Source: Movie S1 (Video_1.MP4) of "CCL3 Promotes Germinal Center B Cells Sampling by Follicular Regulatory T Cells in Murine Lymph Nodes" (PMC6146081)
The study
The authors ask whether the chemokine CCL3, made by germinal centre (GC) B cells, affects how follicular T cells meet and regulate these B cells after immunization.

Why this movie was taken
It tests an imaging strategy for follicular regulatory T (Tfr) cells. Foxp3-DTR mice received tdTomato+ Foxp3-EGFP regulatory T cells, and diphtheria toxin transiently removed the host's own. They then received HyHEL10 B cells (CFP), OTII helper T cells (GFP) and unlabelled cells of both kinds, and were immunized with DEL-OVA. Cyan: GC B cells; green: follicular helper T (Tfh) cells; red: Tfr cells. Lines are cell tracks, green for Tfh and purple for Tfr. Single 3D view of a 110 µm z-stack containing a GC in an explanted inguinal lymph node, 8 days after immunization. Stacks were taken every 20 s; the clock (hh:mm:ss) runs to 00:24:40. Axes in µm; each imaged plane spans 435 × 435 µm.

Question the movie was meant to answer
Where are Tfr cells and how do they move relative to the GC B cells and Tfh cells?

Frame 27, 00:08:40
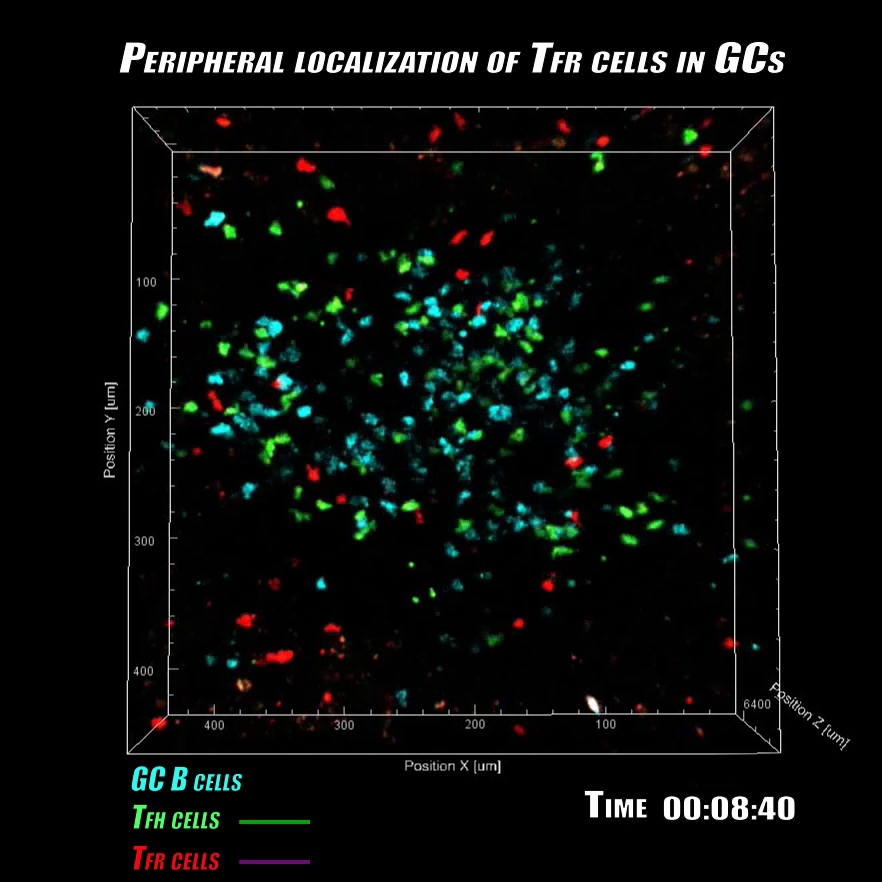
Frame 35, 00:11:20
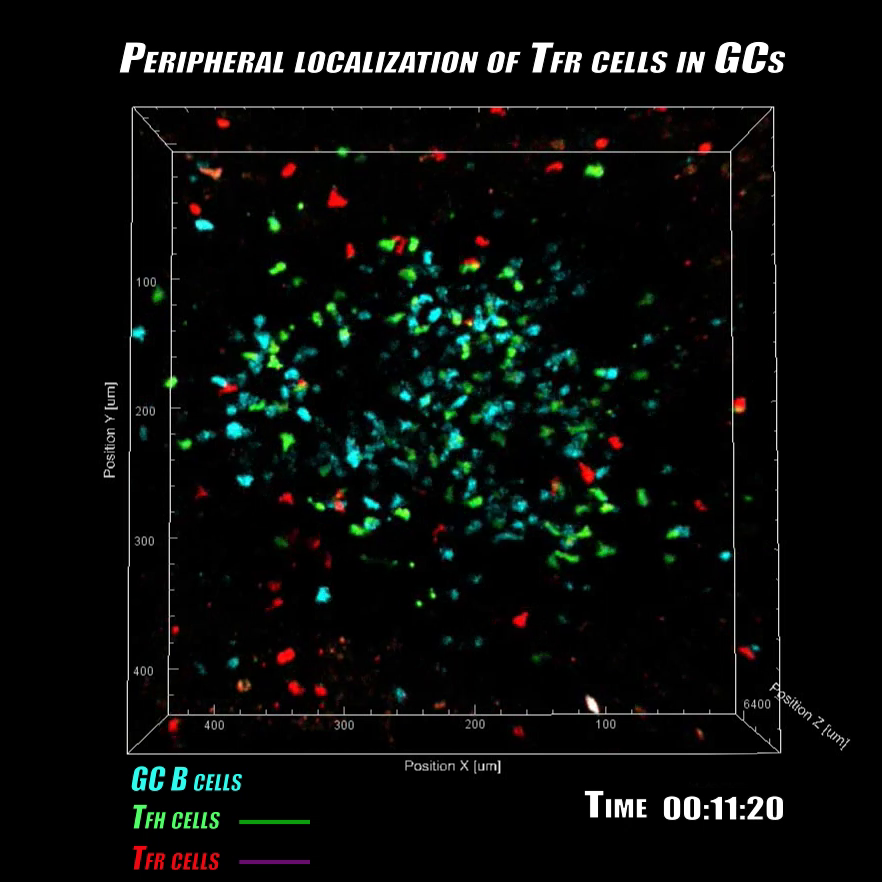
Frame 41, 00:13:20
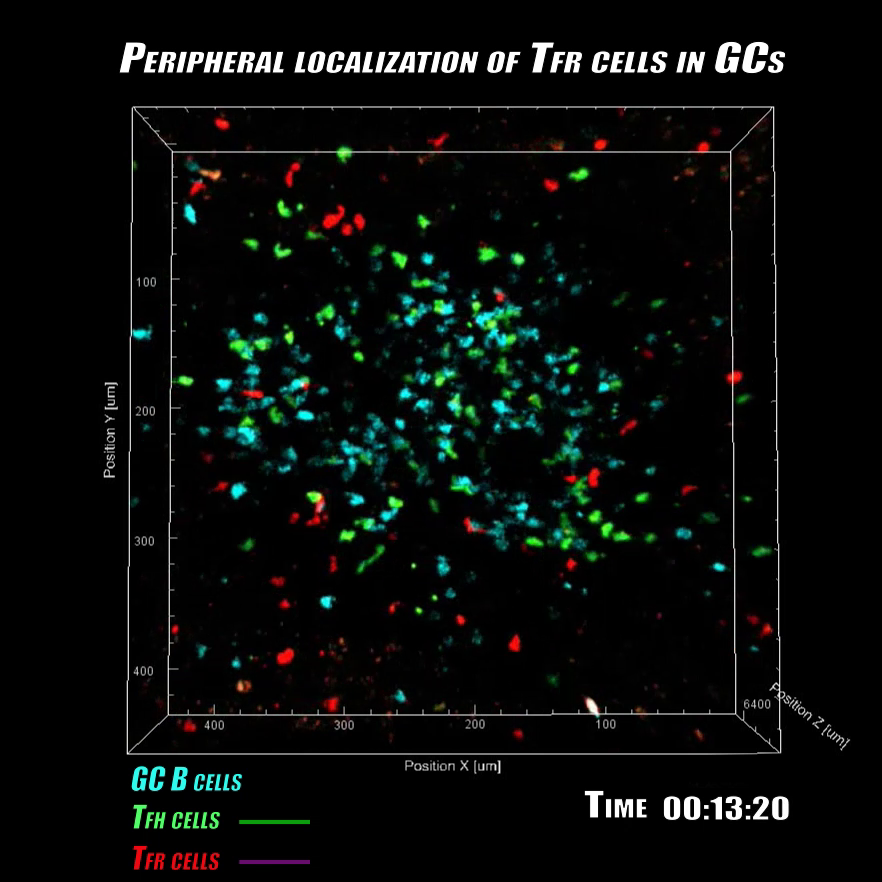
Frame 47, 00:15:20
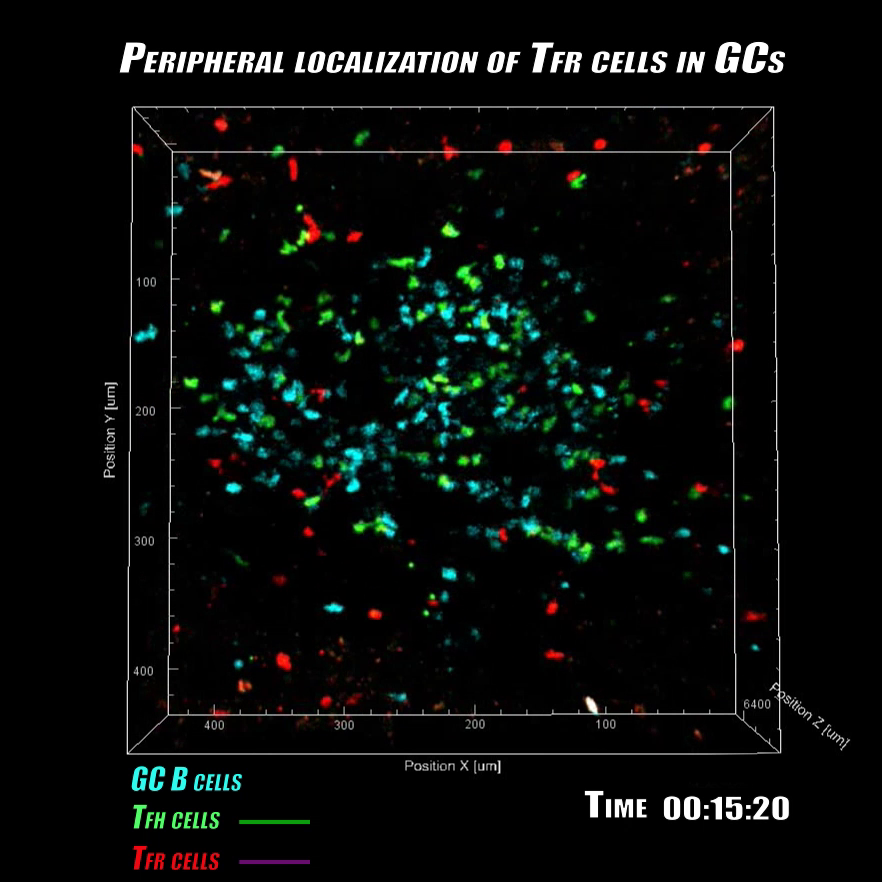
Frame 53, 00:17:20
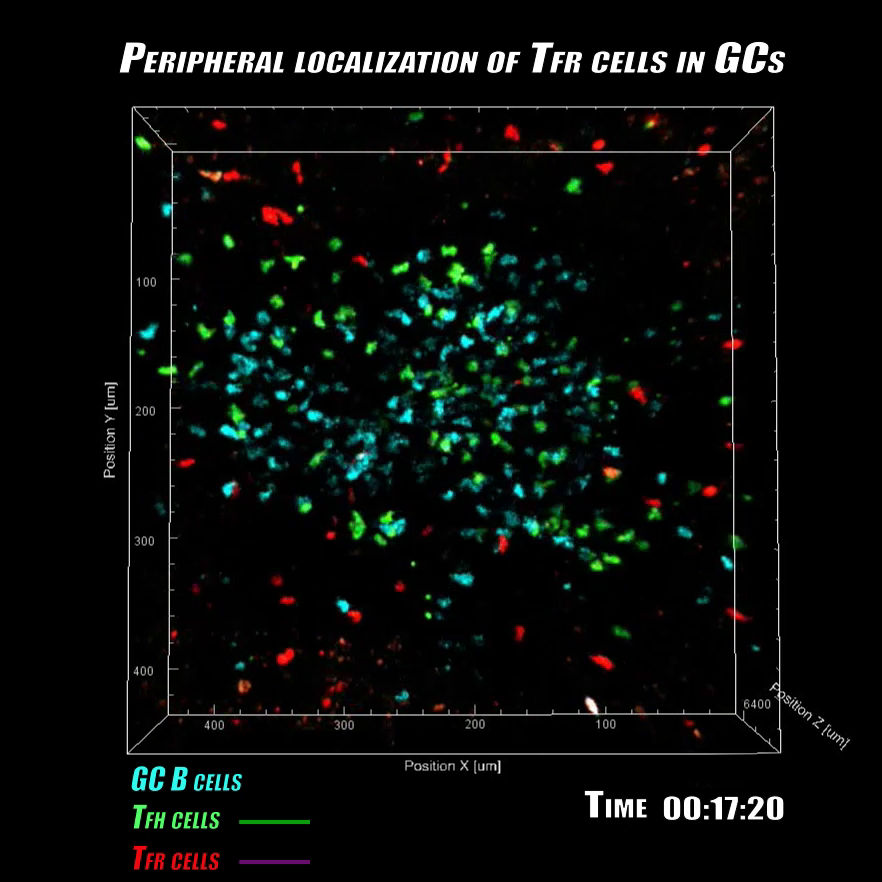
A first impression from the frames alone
One apparently arrested Tfh cell is attended by several Tfr cells for about 3 min. Seen: between about 12:20 and 15:20 a GFP+ body stays within roughly 10 µm at the notch while two or more tdTomato+ bodies sit beside, below or over it. At 13:20-13:40 their signals mix strongly. The replay shows GFP+ signal in the same knot from about 10:20. The notes describe bunching around Tfh cells here, but not that one partner may hold still while several Tfr cells converge on it. Inference: the looping paths could be several regulators serially or jointly engaging one arrested helper, for example a Tfh cell bound to an unlabelled antigen-presenting B cell. Most Tfh cells in this GC keep moving, so an arrested one is a good place to look for regulation. Tfr cells also carry Foxp3-EGFP and depth is collapsed, so the GFP+ body may be partly Tfr signal.

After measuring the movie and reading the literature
Regulatory cells crossed a helper–B cell pair
In one event, a helper T cell loitering at the edge of a germinal centre was joined by a dim B cell that stayed beside it for about seven minutes while regulatory T cells passed over or beside the pair, but the flat view cannot show touching, and across the movie such overlaps are no commoner than chance.

The test that would settle contact, 3D distance, cannot be run on this one flat view, and the movie-wide test for Tfr seeking Tfh–B pairs came out negative. What follows is one event in one movie.

At the lower-left edge of the germinal centre lies a dark notch where Tfr cells loop. The first reader saw a helper cell apparently parked there among several Tfr, and guessed that an invisible B cell held it.

The sighting is partly right. One bright green body can be followed across the event. It is pure green afterwards, and tdTomato cells carry almost no visible green, so it is not one of the red Tfr. Its yellow phase (frames 42-44) is red passing over it. Red lies within 5.6 µm in 9 of 10 frames against about one after local shifts.

Two words were too strong. 'Arrested': the cell wriggles at about 8 µm/min, its confinement is only 16th percentile among helper windows, and 13 of 32 long tracks are confined as long. It loitered about four minutes before the event and three after the Tfr had gone. 'Several': two or more Tfr are within 10 µm in only 3 of 10 frames, and the wider crowd was there in all ten preceding frames.

A visible partner was missed. A dim cyan body with the colour balance of the CFP B cells travels to the helper with a Tfr within 7 µm in 12 of 12 frames 34-45 (shift null 1.2), joins it at frame 39, stays within 8 µm in 23 of 23 frames, about 7.3 minutes, and then parts. The pairing is only modestly better than chance (22 versus 8 of 23, P 0.048), because B signal is dense, and 9 of 70 helper tracks show as long a proximity. Long Tfh–B and few-minute Tfr–B contacts are both plotted in the paper (Fig 6).

Were the Tfr drawn to the pair? Probably not. The site held Tfr in 20 of 26 earlier frames; another helper in the same notch scored as high at the start; and across the movie red is not enriched at Tfh–B interfaces (3.57% versus 3.65%) and is lower than shifted on B cells. Crowding in a busy notch suffices. Cause and effect are untested.

The paper uses this movie only for peripheral localisation, and no other movie shows all three cell types. The nearest opened paper shows Tregs targeting APCs already engaged by effectors in islet grafts. A follicular version remains possible, about 8%.

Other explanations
(1) Tfr target an arrested Tfh cell (first reader). For: 9 of 10 frames versus ~1 by shift. Against: not unusually slow (67th percentile speed); loitering precedes and outlasts Tfr; two or more Tfr within 10 µm in 3 of 10 frames only; the site held 1-2 Tfr in 20 of 26 frames 9-34; Tfr shifted in time alone still give up to 1.8 per frame; another Tfh track in the same notch scored as high; 29 of 2,199 overlapping windows match the red-pixel count. ~0.10.
(2) Tfr accompanied or probed the B cell (CCL3-type sampling) and met the Tfh cell secondarily. For: Tfr within 1.8-6.8 µm in 12 of 12 frames while it moved, 0 of 400 local shifts as high. Against: one event chosen after the fact; more than one Tfr supplies the signal; across the movie red pixels are not enriched on B cells but lower (0.161 versus 0.215 under spatial shift, 99% of shifts higher). ~0.3, overlaps with the best explanation.
(3) Pure depth superposition. For: 110 µm, one view, additive colours, dense B signal. Against: persistence of the pair. ~0.3 for Tfr–Tfh, ~0.25 for Tfh–B.
(4) Green body is a tdTomato+ Foxp3-EGFP Tfr: <0.03 (no red before or after; tdTomato cells show G/R ~0.07). A host DTR-GFP Treg (Fig 5C gates EGFP) is conceivable but should be dim: ~0.03.
(5) Several successive green cells: continuous from frame 32; ~0.1.

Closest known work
Nearest opened: PMC9462475 (passages), intravital islet allografts: Tregs specifically target APCs simultaneously contacted by effector T cells. Same: Treg at an effector–APC pair, there shown statistically. Differs: graft, CD11c+ APC, not Tfr or GC. PMC6146081 (opened; source): reports long Tfh–B and short Tfr–B contacts separately, not a Tfr at a Tfh–B pair. What is left as new: one projected example in a GC, unproven in depth and without enrichment over chance. PMC8222975 (one passage opened): review, limited evidence of direct Tfr–GC B interaction, imaging needed. Abstracts only: PMC7181357 (in vitro Tfr suppression of Tfh help), PMC8528402 (Tfh–B entanglement, no Tfr). Nine searches (26-29, 32-35, 39) returned no live imaging of a Tfr–Tfh–B triad; they cover open titles and abstracts only.

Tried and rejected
Movie-wide Tfr enrichment at Tfh–B interfaces: 3.57% of red pixels versus 3.65±0.75% after local spatial shifts (P 0.48): none. Versus Tfh alone 8.9% against 8.3% (P 0.34): none. Versus B cells 16.1% against 21.5%: lower. Time-shifted null 3.10±0.27% (0 of 46 higher): a small excess that does not survive the spatial null and whose shifts are not independent. The same shift approach detects the single target event (9 of 10 versus 1.0), its positive control.
Tfr slowing the Tfh cell: rejected; 100-s displacement 6.3 µm before, 4.7 during, 4.9 just after, 9.6 later.
Limits: the event was chosen after the fact, so its P values are descriptive. Automated Tfh tracks are 2D and swap or split (the target itself is not recovered as one matching track). The Tfr detector (mean 49 per frame) includes static autofluorescence and can split an elongated cell. The B detector is crude (mean 599 per frame) and includes noise. When cyan lies under green (frames 50, 58) the B centroid is uncertain. First crop was misplaced and discarded. Depth from Fig 5E was not recoverable.

